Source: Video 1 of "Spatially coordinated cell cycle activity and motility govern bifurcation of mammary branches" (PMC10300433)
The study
The authors culture embryonic mouse mammary glands with their surrounding mesenchyme and film the epithelium to ask how cell cycle activity and cell movement relate to branch growth and branch point formation.

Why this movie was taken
It is a live view of terminal branches without drug treatment. Mammary buds were isolated at E13.5 from K14-Cre;R26R-Fucci2a-flox/wt embryos, so only epithelial cells carry the nuclear reporter, and imaged by confocal microscopy after about 5-6 days of culture. Cyan nuclei are in S/G2/M (hGeminin-mVenus); magenta nuclei are in G1/G0 (hCdt1-mCherry). 3D stacks were taken every 20 min for 15 h (printed clock, h:min). The same period is shown in turn as a maximum intensity projection, as a single confocal slice through the middle of the branch, and as the projection with automatically detected nuclei circled in yellow ("Spots"), so the clock should restart. The thin line appears to outline the epithelium (not explained in the caption). Scale bar 30 µm.

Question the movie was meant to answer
Where in the branches are nuclei of each cell cycle phase, and how do their distribution and the branch shape behave over time?

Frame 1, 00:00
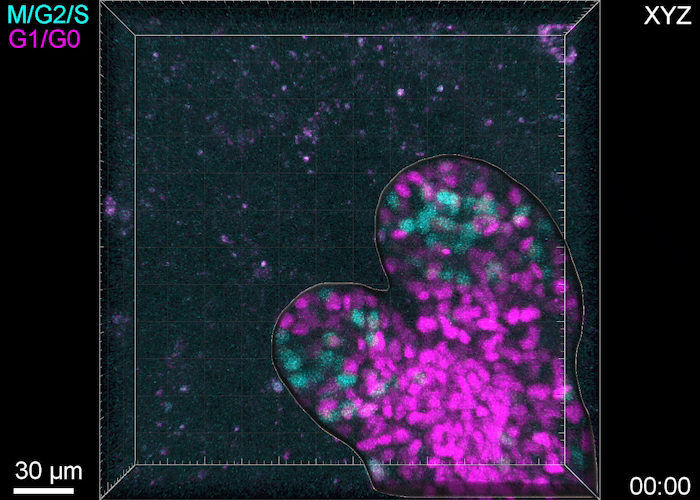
The mammary epithelium here is a solid, multilayered embryonic sprout growing into unlabelled mesenchyme, whose signals (FGFs and others, from earlier work) support its growth and branching. K14-Cre restricts Fucci2a to the epithelium. Each nucleus accumulates hCdt1-mCherry during G1/G0, loses it as S phase begins, then carries hGeminin-mVenus until it is degraded at the end of mitosis. A branch could lengthen through division at its tip, through cells moving into it, or both, so the experiment asks where cycling cells sit as the shape changes.

At the start, the epithelium has already formed two rounded tips on a shared stalk, separated by a sharp cleft. Geminin-positive nuclei cluster in both tips, mixed with Cdt1-positive ones, whereas the stalk is almost entirely in G1/G0. Cdt1 is also brighter in the stalk; because it builds up with time in G1, these cells have probably paused or left the cycle, though overlapping nuclei in the projection add to the brightness. Nuclei beside the cleft are mainly Cdt1-positive. A few nuclei seem to carry both reporters, consistent with the G1/S transition or with overlap in depth. One frame cannot show whether tip cells arose there or migrated in.

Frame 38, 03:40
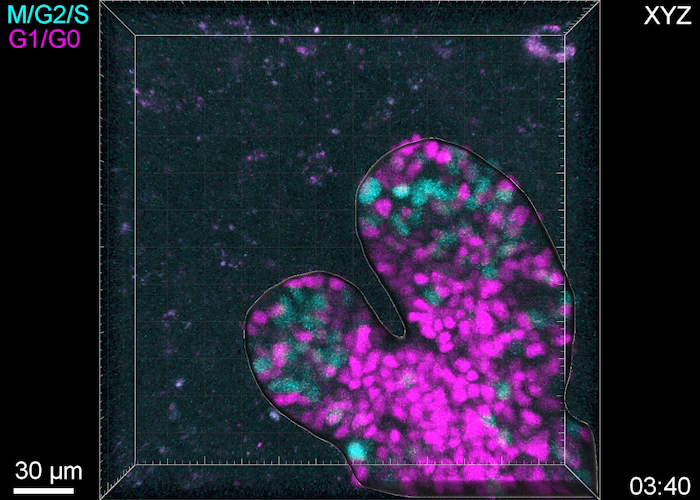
The two tips grow apart as true branches: both push outward by roughly 10-15 µm while the cleft between them deepens and narrows, its drawn base moving about 25 µm toward the stalk. The outline jumps forward and back during the first hour and a half, while nuclei beside it move only a few micrometres, so the clearest opening comes after 01:40. Nuclei in the stalk meanwhile shift about 7 µm toward the tips, against the cleft, so the deepening is not whole-tissue drift. Nuclei on the smaller branch's side of the cleft swing about 10 µm away from it, which helps open the gap. Mesenchyme or matrix in the cleft may contribute, but neither is labelled here.

Nuclei around the cleft remain mostly Cdt1-positive throughout, which makes local proliferation an unlikely driver of the deepening. Geminin-positive cells stay concentrated in both tips as these advance, many lying just inside an outer rim with many Cdt1-positive nuclei, so the cycling zone travels with the tip. Scattered Geminin-positive nuclei in the stalk, including a bright one at its flank, show that some cells there still cycle. Division and migration into the tips remain unseparated.

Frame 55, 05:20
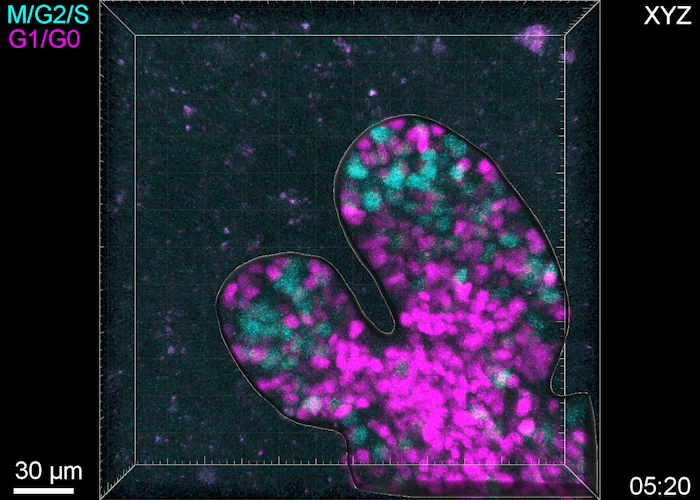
The branches now lengthen mainly by advancing at their tips. Measured from the cleft base, both tips extend by about 11 µm in 1 h 40 min, while the base stops retreating toward the stalk and shifts only about 6 µm sideways, perhaps with the whole tissue. The branch point has therefore nearly settled, and the cleft deepens because its walls grow outward.

Geminin-positive cells keep pace with both tips, some now close to the leading edge of the larger one. Cells bordering the cleft base stay Cdt1-positive, as does most of the stalk, which again argues against local proliferation shaping the cleft. Dimmer Cdt1 nuclei behind the larger tip may be in early G1, left behind as it advances, or simply lie deeper.

The bright Geminin-positive cell at the stalk flank becomes larger and dimmer by 04:20, then fades. That fits nuclear envelope breakdown and Geminin degradation at mitotic exit, though no daughters are resolved.

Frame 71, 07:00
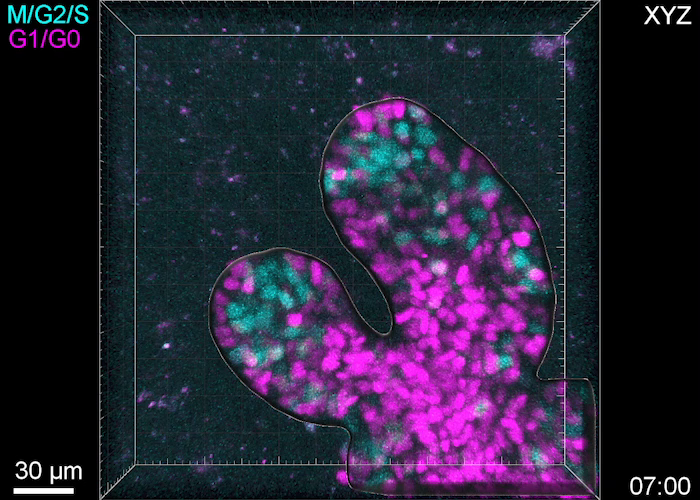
The two branches now grow unequally. The larger tip advances about 11 µm, much as before, while the smaller one slows to about 4 µm. The cleft base and the nuclei beside it hardly move, confirming that the branch point has settled over this interval. The larger branch also leans over the cleft: its inner wall and outer flank both shift about 7 µm toward its sister, so part of its apparent advance is bending or displacement, not elongation.

Geminin-positive cells remain clustered in both tips, on the leaning side in the larger one. The smaller tip slows even as its Geminin-positive area grows by more than a third, mostly by 06:00, so more cells there appear to have reached S/G2/M. The amount of local cycling therefore does not set the speed of advance at that moment.

The densely packed Cdt1-bright cells of the stalk spread out, and their zone extends about 10-15 µm into the larger branch. Nuclei along the middle of that branch shift about 10 µm tipward while stalk nuclei move only about 2 µm, so tissue is being carried forward and stretched behind the tip. Cells building up Cdt1 as G1 lengthens could add to the change. A seemingly double-positive spot on the outer flank separates into neighbouring Cdt1 and Geminin nuclei, so it was probably overlap rather than G1/S transition.

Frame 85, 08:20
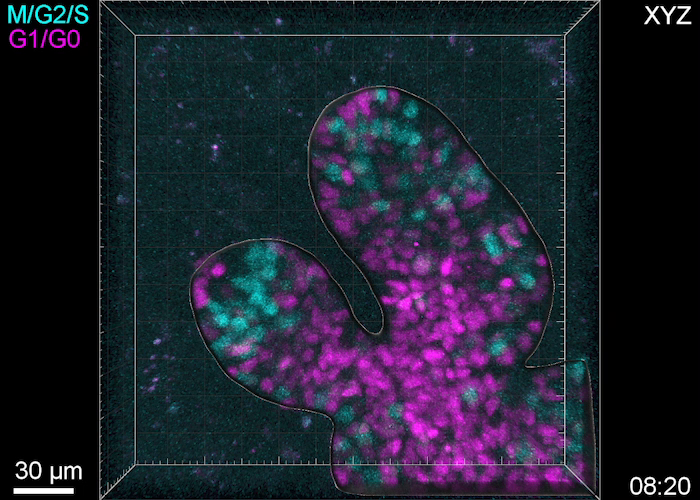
The smaller tip regains pace, mostly after 07:40, moving about 11 µm against about 10 µm for the larger, so its slowing was temporary. Much of this is displacement: the outer shoulders where the branches join the stalk move about 8-10 µm the same way. About 3 µm of it comes in the last 20 min as a uniform shift of tips, stalk and flanks together, so the specimen as a whole probably moved. The base shifts about 4-5 µm, less than the nuclei on its larger-branch side, so my "settled" branch point was fixed in the field but not strictly within the tissue: the cleft deepens by a few micrometres relative to its neighbours.

Geminin-positive cells form a larger, still compact group in the smaller tip, whereas those in the larger spread into a looser array, one near its leading edge. Cell mixing, or mitotic exit by some and S-phase entry by others, could do this. Cells around the cleft stay in G1/G0. Cdt1 dims by about 40% between 08:00 and 08:20 throughout, with no matching loss of Geminin. It is too abrupt and uniform for a cell-cycle response and coincides with the whole-specimen shift; imaging is likelier.

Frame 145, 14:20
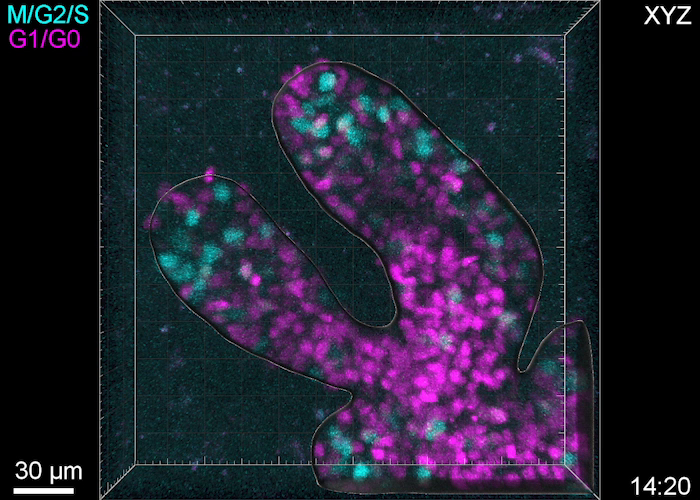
The smaller branch now elongates faster than its sister, thinning as it does so. Measured from the cleft base it gains about 30 µm in 6 h, at a fairly even pace, against about 12 µm for the larger, which also keeps leaning toward it. Its neck narrows from roughly 48 to 36 µm. Neck nuclei are not simply left behind: they shift about 15 µm tipward and those in the tip about 30 µm, so the branch stretches along its length. Narrowing with stretching suggests cell rearrangement, though neighbour exchange is not resolved.

Geminin-positive cells in the smaller tip stay clustered until about 12:20, then lose about 40% of their area and scatter while the tip still advances, so its pace does not follow its momentary number of cycling cells. The remaining nuclei keep their brightness, so a global fading of the reporter is unlikely and several cells have probably left the S/G2/M pool.

The branch point holds its position in the field, but G1/G0 nuclei of the stalk shift about 13-15 µm tipward past it, while the flank lobe beside the smaller branch moves much less. Tissue therefore seems to flow into the branches around the cleft. The base broadens into a U, most clearly in the last hour. On both stalk flanks, the shoulders swell into lobes behind deepening notches. Both contain Geminin-positive cells, but whether they are new buds is unclear.

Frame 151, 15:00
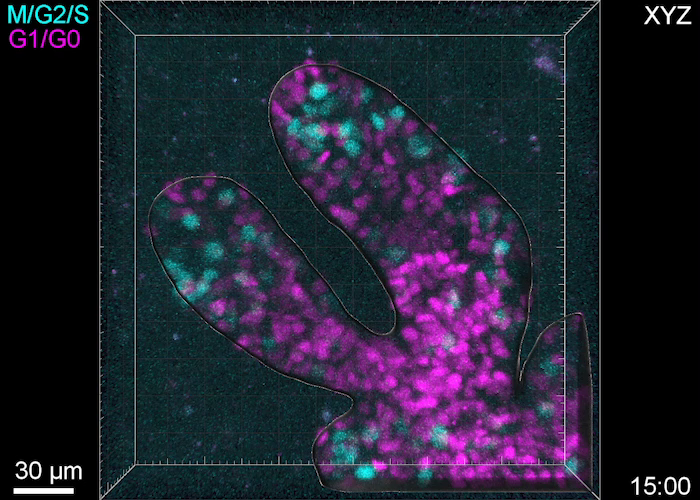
The branches do not clearly pause at the end of this 15 h projection. Until 14:40 nuclei in both tips still creep forward, about 3 µm in the smaller one and less in the larger. Then tips, stalk and flank lobes all shift together by about 3-4 µm the other way, which points to movement of the whole specimen rather than recoil of the branches. Because this shift cancels the earlier advance, the tips only appear to stand still between 14:20 and 15:00.

The cleft narrows as the drawn inner wall of the larger branch moves toward its sister, and its base tapers. Most of the base's apparent 4-6 µm deepening is the same common shift. The U-shaped broadening I described may therefore be partly how the outline was drawn. The notch behind the larger branch also tightens into a slit. The outline of that branch's outer flank moves inward, but a Geminin-positive nucleus nearby does not follow, so the flank may be partly redrawn.

Geminin-positive cells persist in both tips, though fewer in the smaller one than some hours before, while tissue around the cleft stays mainly Cdt1-positive. The cleft thus keeps its shape without local enrichment of cycling cells.

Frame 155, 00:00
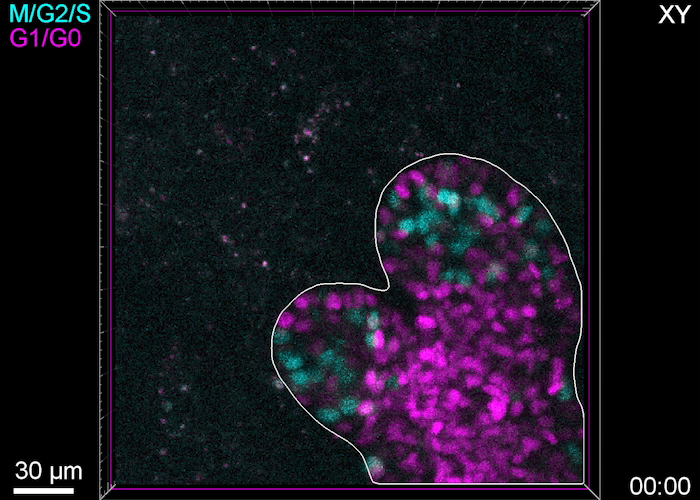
The movie returns to the start of the same 15 h, so the branches have not retracted. A single optical section now shows how cells are arranged inside them. Geminin-positive nuclei lie within the body of both tips, with many Cdt1-positive nuclei along the outer rim, especially beside the cleft in the smaller tip. Cycling cells are therefore interior as well, not only seen through the surface.

The stalk core is almost entirely in G1/G0. Its Cdt1 remains brighter than in most of the tips without stacked nuclei, which weakens the overlap explanation and favours longer G1 or cell cycle exit. Some pale nuclei at the smaller tip's border with the stalk still show both reporters, making G1/S transition more plausible, though closely apposed neighbours could mimic it.

A nucleus-poor gap extends about 15 µm inward from the drawn cleft base. It may be unlabelled cells or a cleft already deeper than outlined; if the latter, the early 25 µm retreat was overestimated.

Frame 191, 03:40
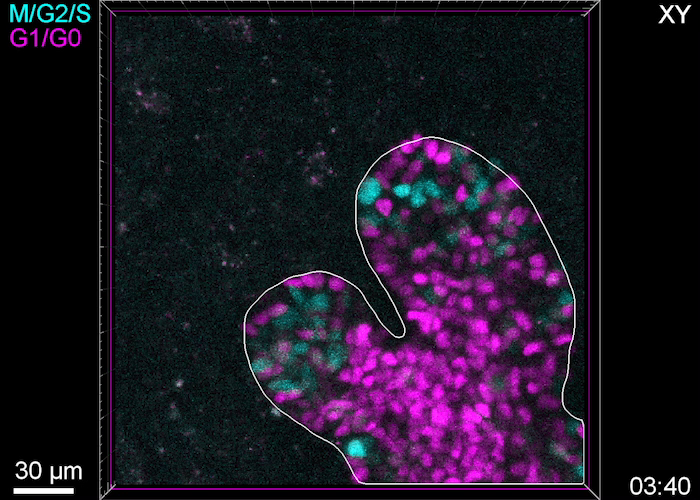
The cleft opens by an unequal movement of its two sides. On the larger branch's side one bright Cdt1-positive nucleus, probably the same cell throughout, hardly moves while the drawn base passes from above it to beside and below it. On the smaller branch's side, nuclei swing about 10 µm away from the cleft, mostly after 01:40, so that branch turns outward. The base's 25 µm retreat was, however, overestimated: the outline darts forward and back in the first 80 min, when nuclei beside it move only a few micrometres, and the nucleus-poor gap extends only about 10-15 µm further. An existing furrow may therefore have been widening as the smaller branch swung out. Cells on both sides remain in G1/G0.

The Geminin-positive zone travels with the smaller tip: its rear border and the tip both advance about 15 µm. In the larger tip the zone contracts to a thin band behind a Cdt1-positive cap, with mostly Cdt1-positive nuclei behind it. Cells there may have divided into G1, been replaced or left this plane.

The stalk-flank cell brightens in Geminin, consistent with S/G2 progression before its later fading. Its early pallor could be G1/S or a close neighbour; four hours from G1/S to division would be short.

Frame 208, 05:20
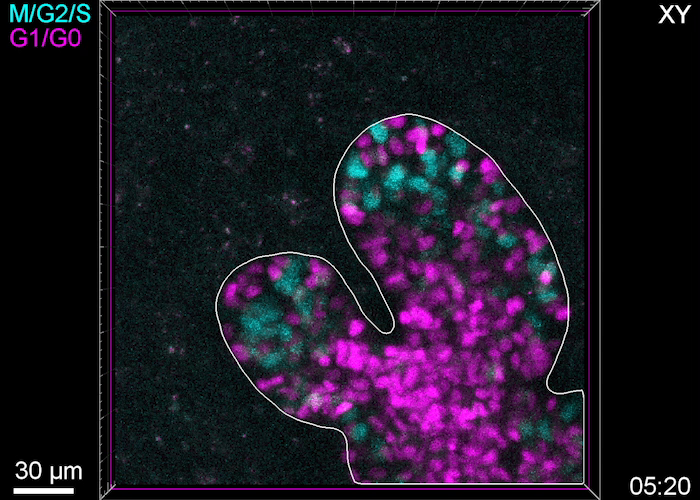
The larger tip keeps its cycling cells as it advances. The thin Geminin-positive band loosens into a broader group, and from 04:40 one Geminin-positive nucleus lies among the Cdt1-positive cells at the leading edge. The cap is therefore not a fixed non-cycling layer. Cells may have moved forward, entered S phase or come into this plane. At 05:00 nuclei already protrude past the drawn outline of this tip, so its apparent jump by 05:20 is partly late redrawing of steadier growth.

The smaller tip carries its Geminin-positive core forward beneath a mostly Cdt1-positive rim. Cdt1-bright clusters on both sides of the cleft base shift only a few micrometres, so the branch point tissue stays largely in place and in G1/G0.

The stalk-flank cell enlarges and dims by 04:20, then fades. The projection shows the same loss, so it did not just leave this plane; mitotic exit remains likely. Dim Cdt1 nuclei behind the larger tip persist in this section, making depth alone a weaker explanation and early G1 more plausible.

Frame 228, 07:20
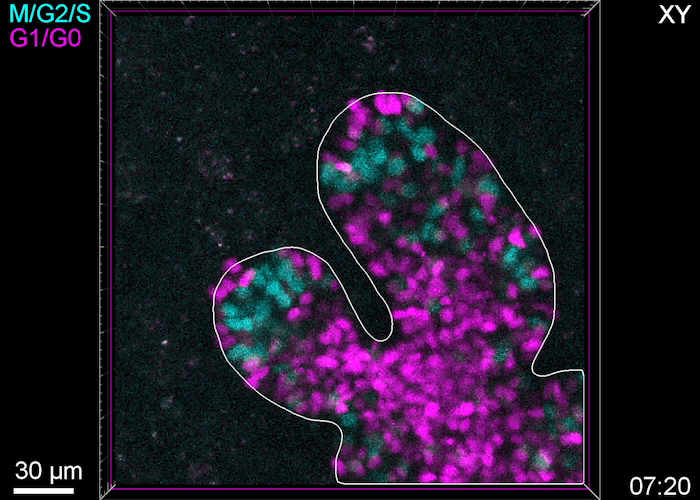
The larger tip re-forms a G1/G0 cap without stopping. From 06:00, Cdt1-bright cells crowd its leading edge, and Geminin-positive nuclei, some of which lay near the edge at 05:20, occupy a band just behind them. The tip still advances about 11 µm while leaning about 10 µm over the cleft, so its very front need not be cycling. Local rearrangement, mitotic exit or cells leaving this plane could all sort the phases this way.

Behind the band, Geminin-positive nuclei appear from about 06:20 among the dim Cdt1 cells. Some of that dimness may therefore reflect S-phase entry rather than the early G1 I favoured, unless cells lagged there or moved into the section.

The smaller tip's Geminin-positive core enlarges by about half under its Cdt1-positive rim, while the tip itself hardly advances. The projection shows a similar rise, so cells probably entered S phase there rather than moving into this plane. Rim nuclei now touch or cross its outline, so the slowing I reported may be partly late redrawing. The cleft base deepens about 4 µm, still within G1/G0 tissue.

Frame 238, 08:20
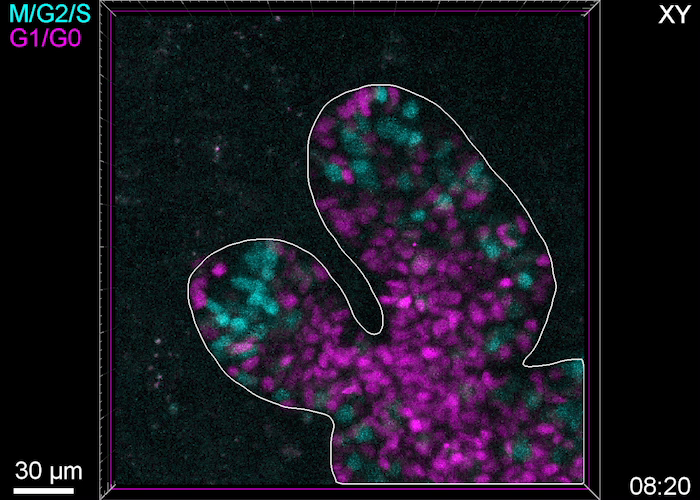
Both branches are mainly carried along in this hour. The cleft base, both shoulders and nuclei near them shift together by roughly 4-6 µm, about half of it in the last 20 min as a uniform movement of the whole specimen. Nuclei in the larger tip move only slightly further than that. The smaller tip's outline moves about 12 µm, but its leading nuclei move only about 8-9 µm, leaving some 3 µm of true growth; the rest is late redrawing.

Because the base moves with its Cdt1-positive neighbours to within a micrometre or two, the branch point keeps its place within G1/G0 tissue. The deepening relative to the stalk that I inferred from the projection is therefore slight in this hour.

In the larger tip the Geminin-positive band loosens, and one or two such nuclei lie at the leading edge, so the G1/G0 cap opens again. The smaller tip's Geminin-positive core moves forward as a narrower group and reaches the border facing the cleft. Movement, cycle transitions or shifts through this plane could do either. Cdt1 also dims here by 08:20, probably an imaging effect.

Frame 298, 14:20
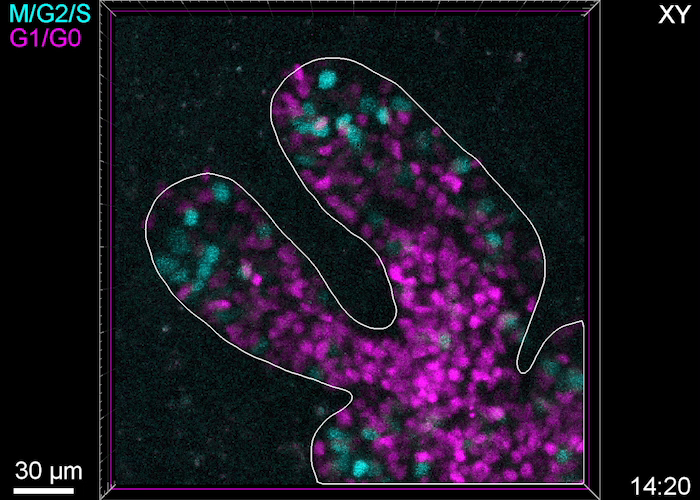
The smaller branch elongates by extending its neck, not by enlarging its cycling zone. Measured from the cleft base, the tip gains roughly 35 µm, at a fairly even pace, and the rear border of its main Geminin-positive group shifts about as far. Nearly all the new length is therefore mostly Cdt1-positive tissue, which also thins near the branch point. Nuclei in this section move tipward by a graded amount: roughly 10 µm near the base and in the stalk, and progressively more through the neck to the tip. Neck cells thus travel with the tip more slowly, and probably rearrange along the axis, instead of being simply left in place. Some tip cells may still enter G1 and lag.

The tip's Geminin-positive cluster is still compact at 12:20, when some nuclei look large and diffuse, then thins and scatters. The projection showed the same loss, so a shift of plane alone is unlikely; several cells probably completed mitosis, though no daughters are resolved.

The larger tip gains little, its Geminin-positive cells interspersed with Cdt1-positive ones. Tissue beside the cleft base stays in G1/G0 as the cleft widens. Geminin-positive nuclei sit in the flank lobes, while cells immediately around the deepening notches are mostly Cdt1-positive, resembling the main cleft.

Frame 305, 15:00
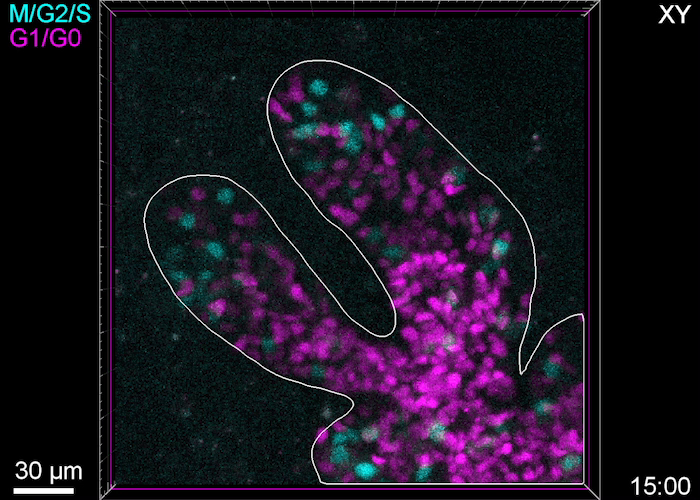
The tissue shifts as a whole at the end of this section. Between 14:40 and 15:00 nuclei in both tips, the stalk and the flank lobes move together by about 3-4 µm away from the leading ends, as in the projection. The backward slip of the larger tip's leading Geminin-positive nucleus is thus mostly displacement of the specimen, and a true stall or recoil cannot be claimed from it.

The smaller tip's Geminin-positive group fades by about half after 14:40, as nuclei across the stalk also change appearance, whereas in the projection it loses only a little over a tenth. This suggests that the tissue also moved through the optical plane. Some mitotic exit remains possible, but cycling has not ceased, because the projection still shows Geminin-positive cells in both tips.

Cells around the cleft remain in G1/G0. The base deepens by about 4 µm, little more than the common shift. The cleft narrowing I ascribed to the larger branch is at least partly redrawn outline, since a dim Geminin-positive nucleus beside that wall does not follow it. Likewise, the outer flank's outline moves inward while a nearby nucleus moves outward, so the branch is probably not constricting there.

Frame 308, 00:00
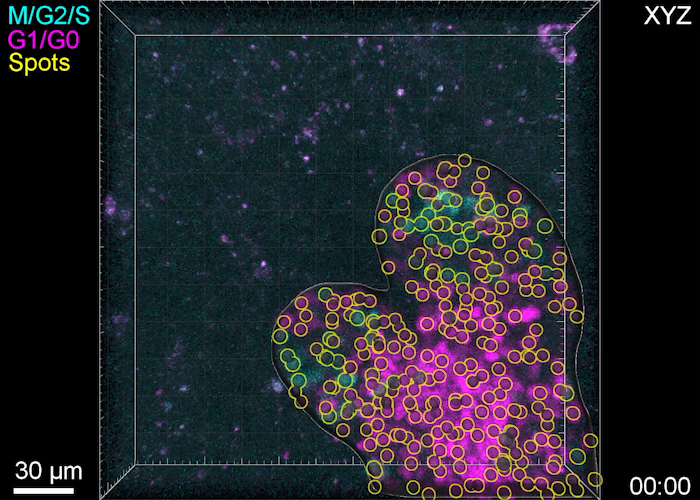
The clock has restarted for the third pass, so the branches have not shrunk back. Automated detection now marks individual nuclei through the tissue's depth, again showing Geminin-positive cells grouped in both tips and G1/G0 cells filling most of the stalk. A few larger, grey-toned detections in the stalk may be cycling cells overlying Cdt1-positive ones, so the stalk is probably not wholly quiescent.

Several apparently Geminin-positive nuclei are marked along the smaller tip's outer edge. The Cdt1-positive rim seen in the single section is therefore incomplete across depth, not a separate non-cycling layer.

Almost no nuclei are marked for roughly 15 µm below the drawn cleft base. Because this gap persists in the projection, it favours a furrow already deeper than outlined, although unlabelled or undetected cells remain possible.

Some bright Cdt1-positive nuclei in the crowded stalk have no mark, so detections there probably undercount cells, and their density cannot be compared directly with that in the tips.

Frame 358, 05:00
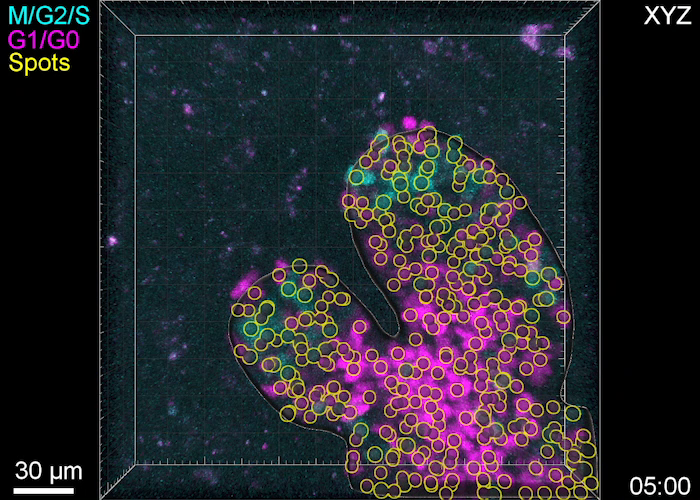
Both branches lengthen while cycling cells stay grouped in their tips and the branch point remains in G1/G0. Each tip moves very roughly 15-20 µm, partly by leaning in the larger branch. Its Geminin-positive cells spread toward the side facing the cleft, and others appear on its outer flank further back. The cleft-side wall behind the tip is mainly Cdt1-positive, so cycling is probably uneven around the branch as well as along it.

The cleft base retreats about 23 µm in all, but unevenly: the outline jumps about 10 µm by 00:40, is back near its start at 01:00 and deepens lastingly only after 01:20. Nuclei on the smaller branch's side swing away from the gap, whereas stalk nuclei move about 12 µm tipward. The nucleus-poor gap below the base shrinks from about 15 to under 10 µm, as expected if the outline is catching up with an existing furrow.

By 05:00, Cdt1-positive nuclei protrude beyond both outlines without marks. Detection probably stops at the outline, so it misses some leading G1/G0 cells. The stalk-flank cell brightens in Geminin from 01:40, then fades by 05:00, again consistent with mitotic exit.

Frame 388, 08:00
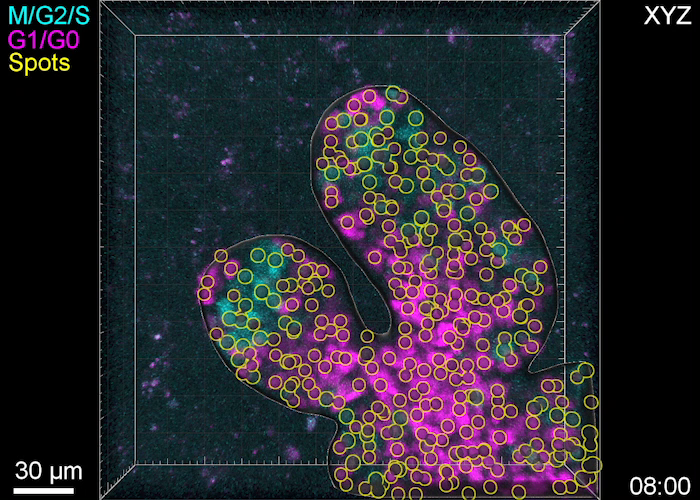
The branches elongate beyond a nearly settled branch point while cycling cells stay biased toward both tips. The cleft base and stalk flank drift sideways by roughly 7-9 µm; measured from the base, the larger tip gains about 20 µm and the smaller about 12 µm, partly through late redrawing. Indeed, the larger tip's outline takes in its protruding Cdt1-positive nuclei by 05:20 and they become marked, supporting my view that detection stops at the outline. Nuclei along the middle of the larger branch move tipward nearly 20 µm, much further than those in the stalk, so the tissue behind its tip is stretching too.

From 06:00 Cdt1-bright cells crowd the larger tip's front, yet a nucleus that looks Geminin-positive is marked there at 08:00, so the cap is incomplete across depth. Other Geminin-positive cells lie well back, in the middle and outer flank, so cycling is enriched at the tip rather than confined to it. The smaller tip's Geminin-positive group nearly doubles in area ahead of its Cdt1-positive neck, consistent with more of its cells entering S/G2/M.

Nuclei now abut the cleft base, as expected if the outline has reached the real furrow. Behind the larger branch, the outer notch deepens about 8 µm beyond the drift, so this indentation begins well before the late stage where I first described it.

